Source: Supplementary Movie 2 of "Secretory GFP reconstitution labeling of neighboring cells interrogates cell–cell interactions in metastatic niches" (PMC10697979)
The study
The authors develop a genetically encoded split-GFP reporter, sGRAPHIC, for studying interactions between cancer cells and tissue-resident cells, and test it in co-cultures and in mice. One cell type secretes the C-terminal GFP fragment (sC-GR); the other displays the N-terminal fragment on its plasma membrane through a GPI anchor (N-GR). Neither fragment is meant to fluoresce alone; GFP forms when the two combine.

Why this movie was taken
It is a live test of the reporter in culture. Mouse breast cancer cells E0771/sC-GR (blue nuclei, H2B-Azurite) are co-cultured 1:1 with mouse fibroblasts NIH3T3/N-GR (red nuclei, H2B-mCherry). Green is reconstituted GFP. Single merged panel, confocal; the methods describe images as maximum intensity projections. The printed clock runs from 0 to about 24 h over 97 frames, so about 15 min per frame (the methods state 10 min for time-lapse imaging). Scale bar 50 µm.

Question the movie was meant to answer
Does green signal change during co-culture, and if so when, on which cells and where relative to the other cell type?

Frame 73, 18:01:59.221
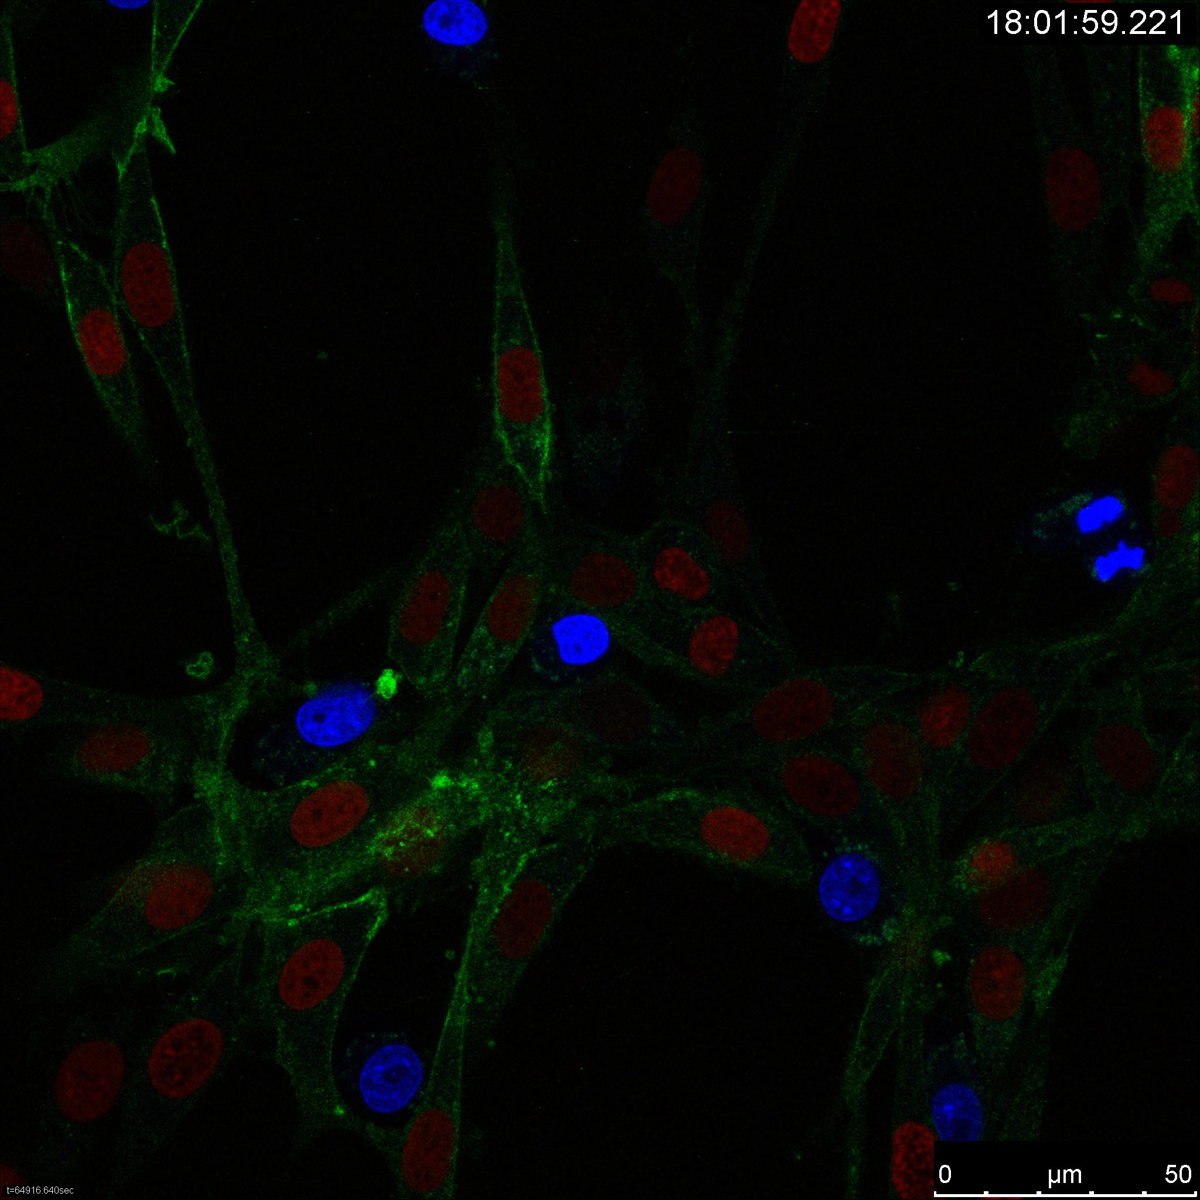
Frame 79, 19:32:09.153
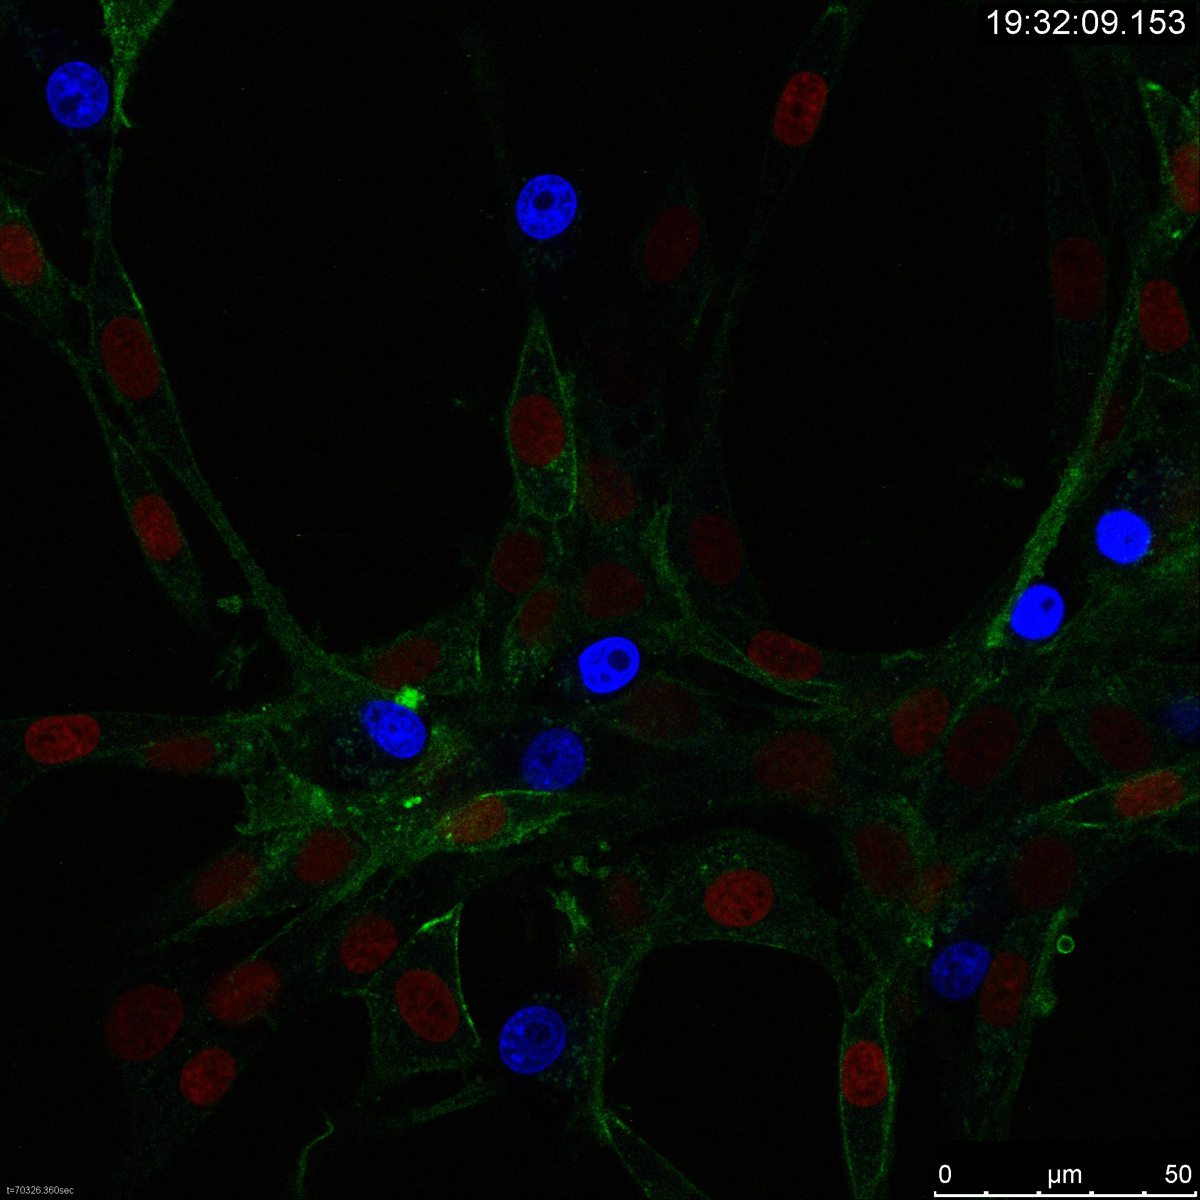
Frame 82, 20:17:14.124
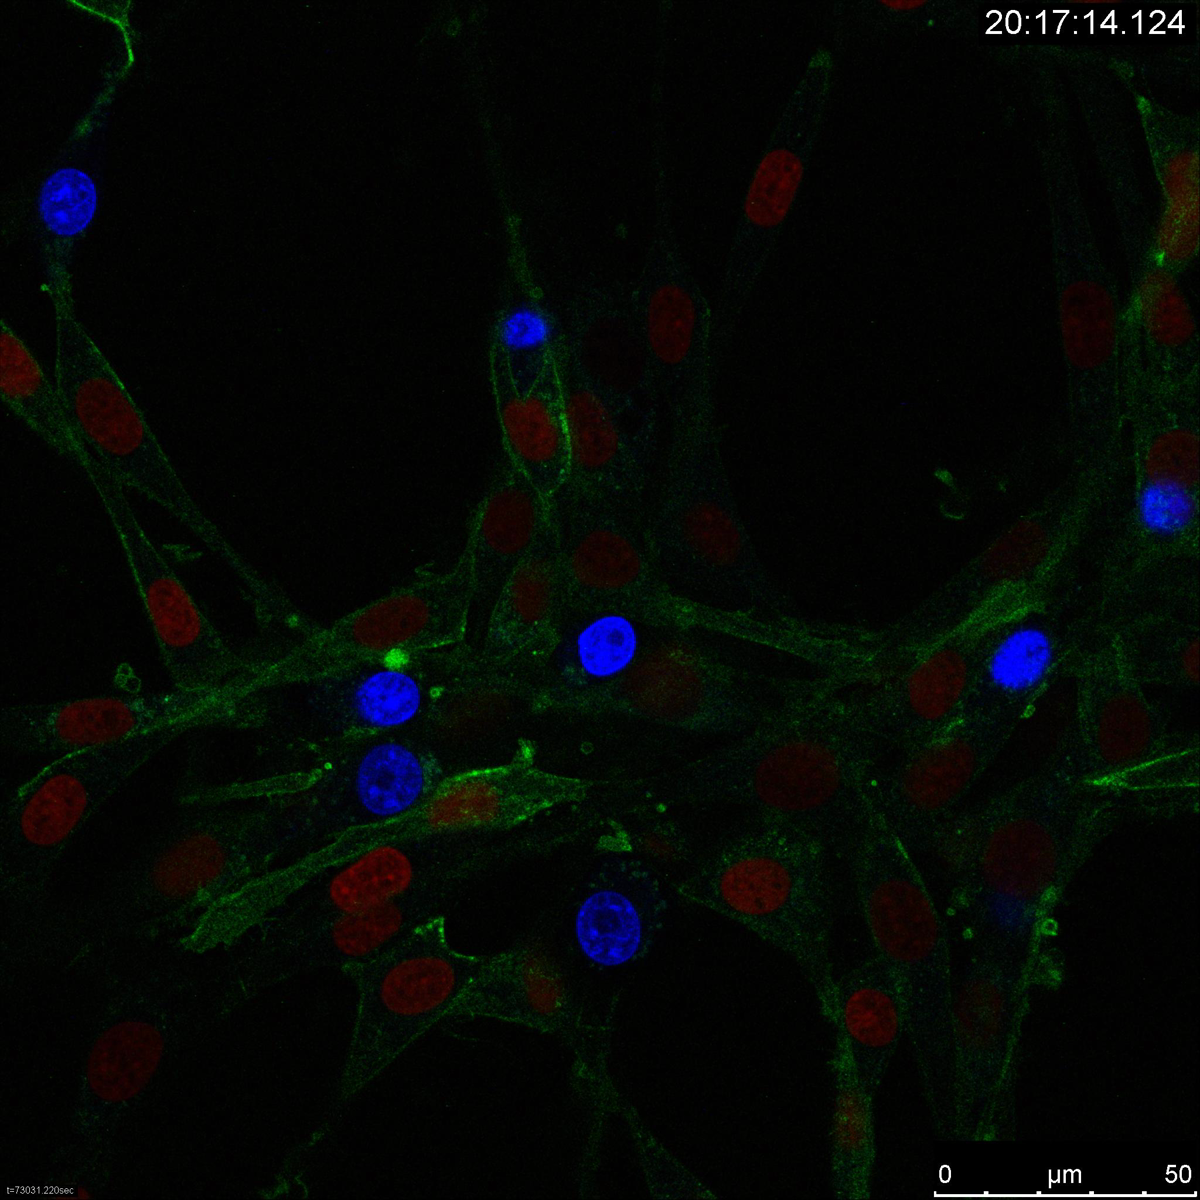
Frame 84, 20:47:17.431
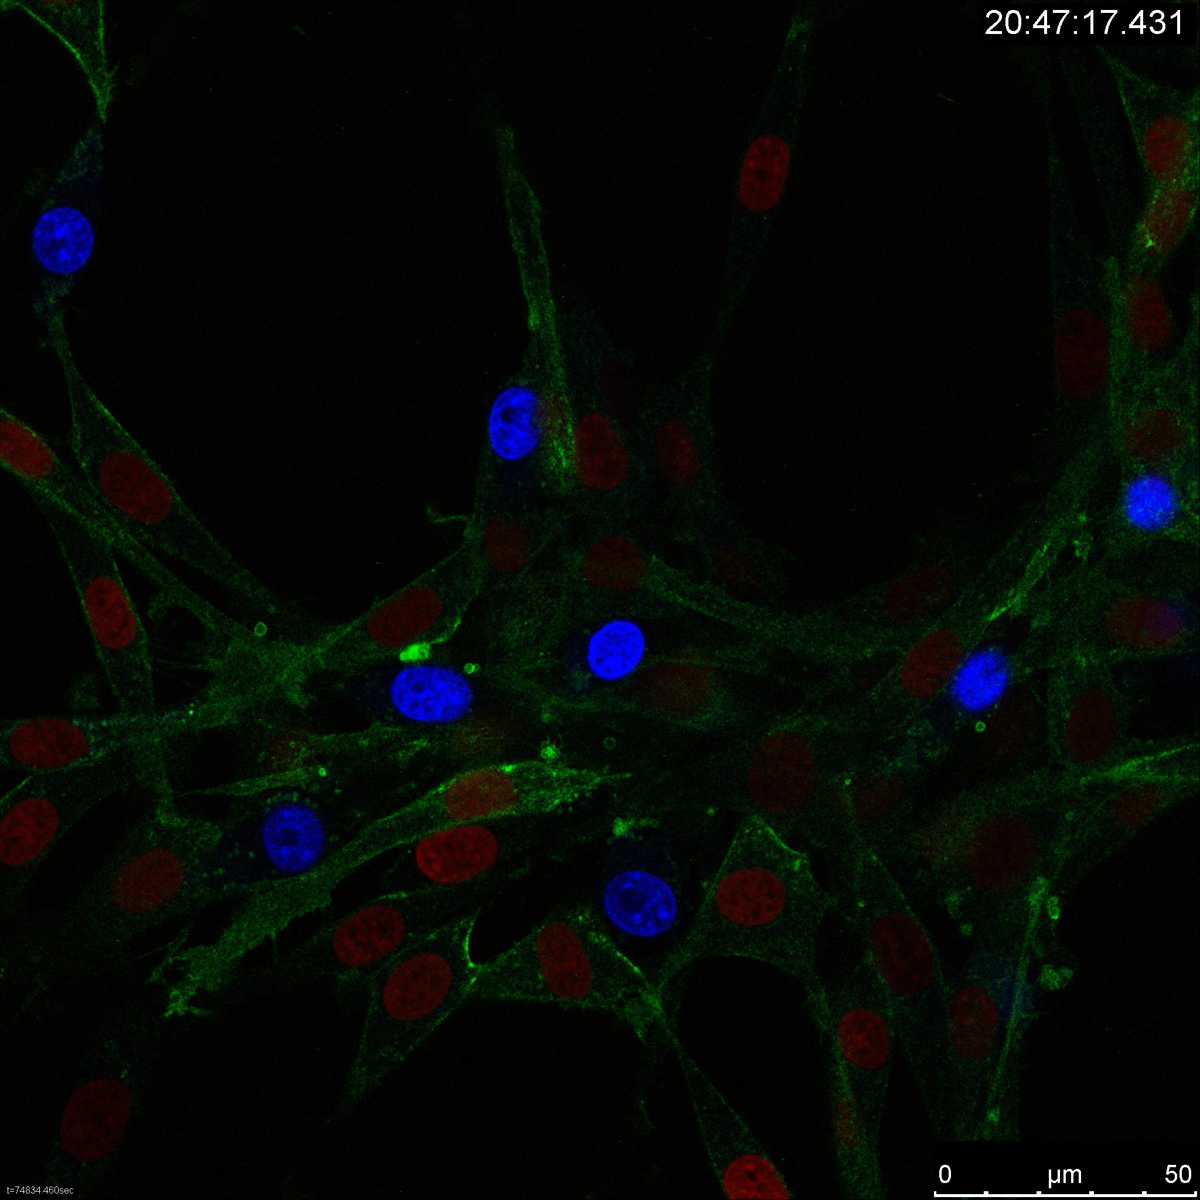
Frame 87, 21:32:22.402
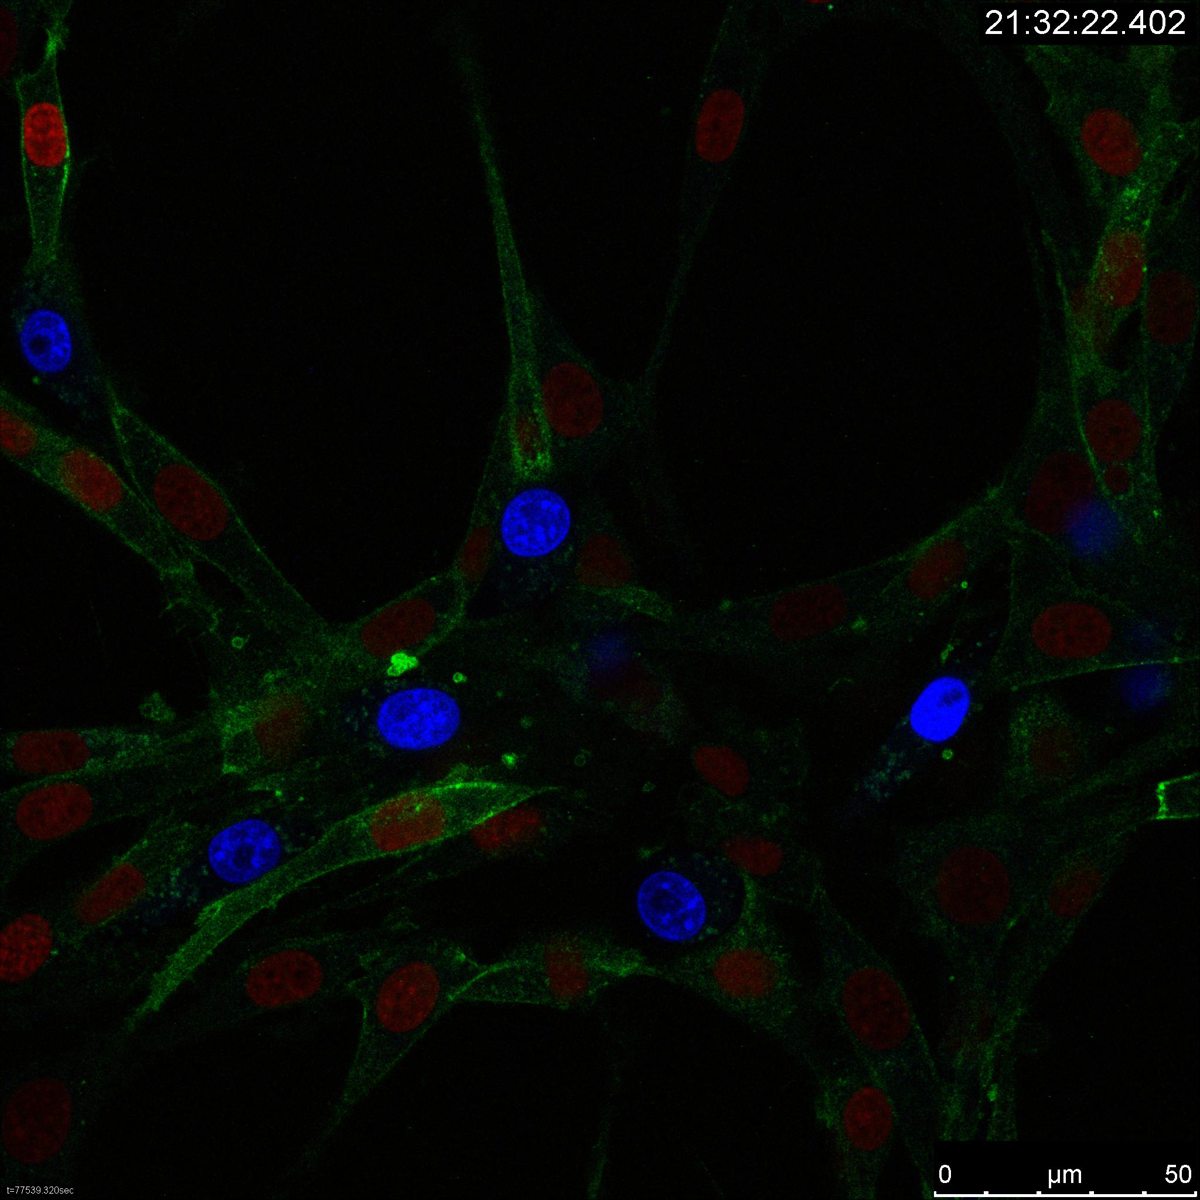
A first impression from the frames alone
The upper clump becomes juxtanuclear in one fibroblast and then moves with it for over 4 h. Seen: estimated on the contact sheets, the clump lies about 15 µm from the fibroblast nucleus at 17:46-18:01, 10-13 µm at 18:32-19:02 and 6-8 µm by 19:32. It then stays about 6-9 µm from that nucleus until 24:02, while both drift together and the cancer nucleus moves independently. The notes compared it mainly with the cancer cell and left its owner open. Inference: the fibroblast is the likelier owner. Approach followed by a fixed juxtanuclear offset would fit uptake of labelled debris and centripetal transport. A fold or particle stuck to the fibroblast surface while its nucleus shifted is equally possible. If taken up, the reporter can also be acquired second-hand, as debris.

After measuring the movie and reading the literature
Fibroblast nucleus moves to a nearly stationary green clump
In one event, a green clump between a cancer cell and a fibroblast ends up beside the fibroblast's nucleus for over four hours, but tracking shows the nucleus moved to the clump, so the movie does not show the clump being swallowed and carried inward.

The tests that would settle whether this clump is inside the fibroblast (z-sections, surface quenching, a lysosome marker) cannot be run on a merged movie. What follows concerns one clump and one fibroblast in one movie.

In this co-culture, a fragment secreted by cancer cells lights up the surface of fibroblasts. The first reader saw a bright clump come close to a fibroblast nucleus and stay there, and proposed uptake and inward transport as one possibility, with a surface fold or stuck particle as the other.

The closeness is real. In 26 of 26 frames the same nucleus could be followed. Its centre lies 13.5-15.9 µm from the clump at first, 6.5 µm by frame 79, 6.0-7.1 µm to frame 91 and 7.9-8.8 µm at the end.

The movement needs correcting. With field movement removed, between frames 72 and 79 the clump moved 1.6 µm (95% interval 0.3-3.9) and the nucleus 10.0 µm (7.3-12.4). A cancer nucleus used as a landmark agrees. So the nucleus came to the clump. Afterwards the two stay together to about frame 91 (spread 1.0 µm). Then the clump swings by more than 50° around the nucleus while the nuclear axis turns slightly the other way. The offset is not fixed.

Moving together is weak evidence for uptake: a separate, free-looking ring keeps its place relative to the clump about as well (1.07 against 0.93 µm).

The clump starts at or beyond the fibroblast's tip, with spikes and a thread toward the cancer cell, and later lies on the fibroblast's bright border. I see no vacuole. One measurement goes against an easy surface reading: the integrated signal falls by about 43% over six hours, although the peak stays high. Surface turnover, focus change or degradation after uptake could each do this.

In Movie 1, one similar clump forms from a fold at a fibroblast's edge against a cancer nucleus and does not become juxtanuclear in a fibroblast. Movie 3 shows none.

I favour a surface fold or adherent remnant (about 65%, inferred) over uptake (about 20%). Engulfment in place remains possible; inward transport is what the tracking contradicts. Fibroblasts are known to engulf dead cells and outside particles can reach the cell body without entering. The source paper's examined text and figures do not describe the clump. One ordinary event; it does not show that the reporter is acquired second-hand.

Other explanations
1. Uptake by the fibroblast, about 20%. For: stable juxtanuclear distance f79-91; integrated signal falls; fibroblasts can engulf dead cells (PMC6695441). Against: no inward movement in the field, no rim or vacuole, spikes and a late thread, border position, late sliding. Engulfment in place as the cell advanced is not excluded; inward transport is the part the tracking speaks against.
2. Free or trapped debris, about 10%. For: a free-looking ring moves alike; green clumps and rings lie left of this cancer cell at f63-69. Against: f79-91 the clump follows the fibroblast nucleus better than the field.
3. Clump on the cancer cell, about 5%. For: thread to the cancer nucleus at f73-74; a green spot over that nucleus at f69-71, perhaps the same object. Against: separation grows from 6.6 to about 25 µm by f97.
4. Imaging artefact: rejected; present in 26 of 26 frames, 0-2 saturated pixels, no repeated frames f60-97.

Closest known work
Nearest opened: PMC6695441 (by keyword). Same: non-professional cells, fibroblasts included, engulf dead cells. Differs: whole dead cells with z-stacks; here a small reporter clump with uptake unshown. PMC2518865 (opened by keyword): particles OUTSIDE HeLa protrusions reach the cell body by actin retrograde flow, so nearing the cell centre does not prove uptake; here the clump hardly moves in the field. PMC10697979 (source, opened by keyword): same reporter, clump not described. PMC7468259 (opened by keyword): membrane diffusion of reconstituted GFP. PMC8043254 (abstract only): nuclei are actively repositioned in migrating fibroblasts. What is left as new: nothing general; only this unreported single event.

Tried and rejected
Phase correlation gave zero drift, probably from fixed text or noise; a nucleus-based drift estimate was unreliable; tile matching was used and bootstrapped. Fixed-threshold segmentation lost the dim nucleus. The nucleus-nucleus null for moving together failed (0 pairs; 5 pairs, perhaps duplicate peaks, spreads 0.5-3.9 µm): four of five moved together as closely as the clump, so this null, as far as it goes, also weakens co-movement as evidence. Radial profiles could not place the cell margin. One script timed out without output. My first statement that brightness does not fall was wrong and is withdrawn.

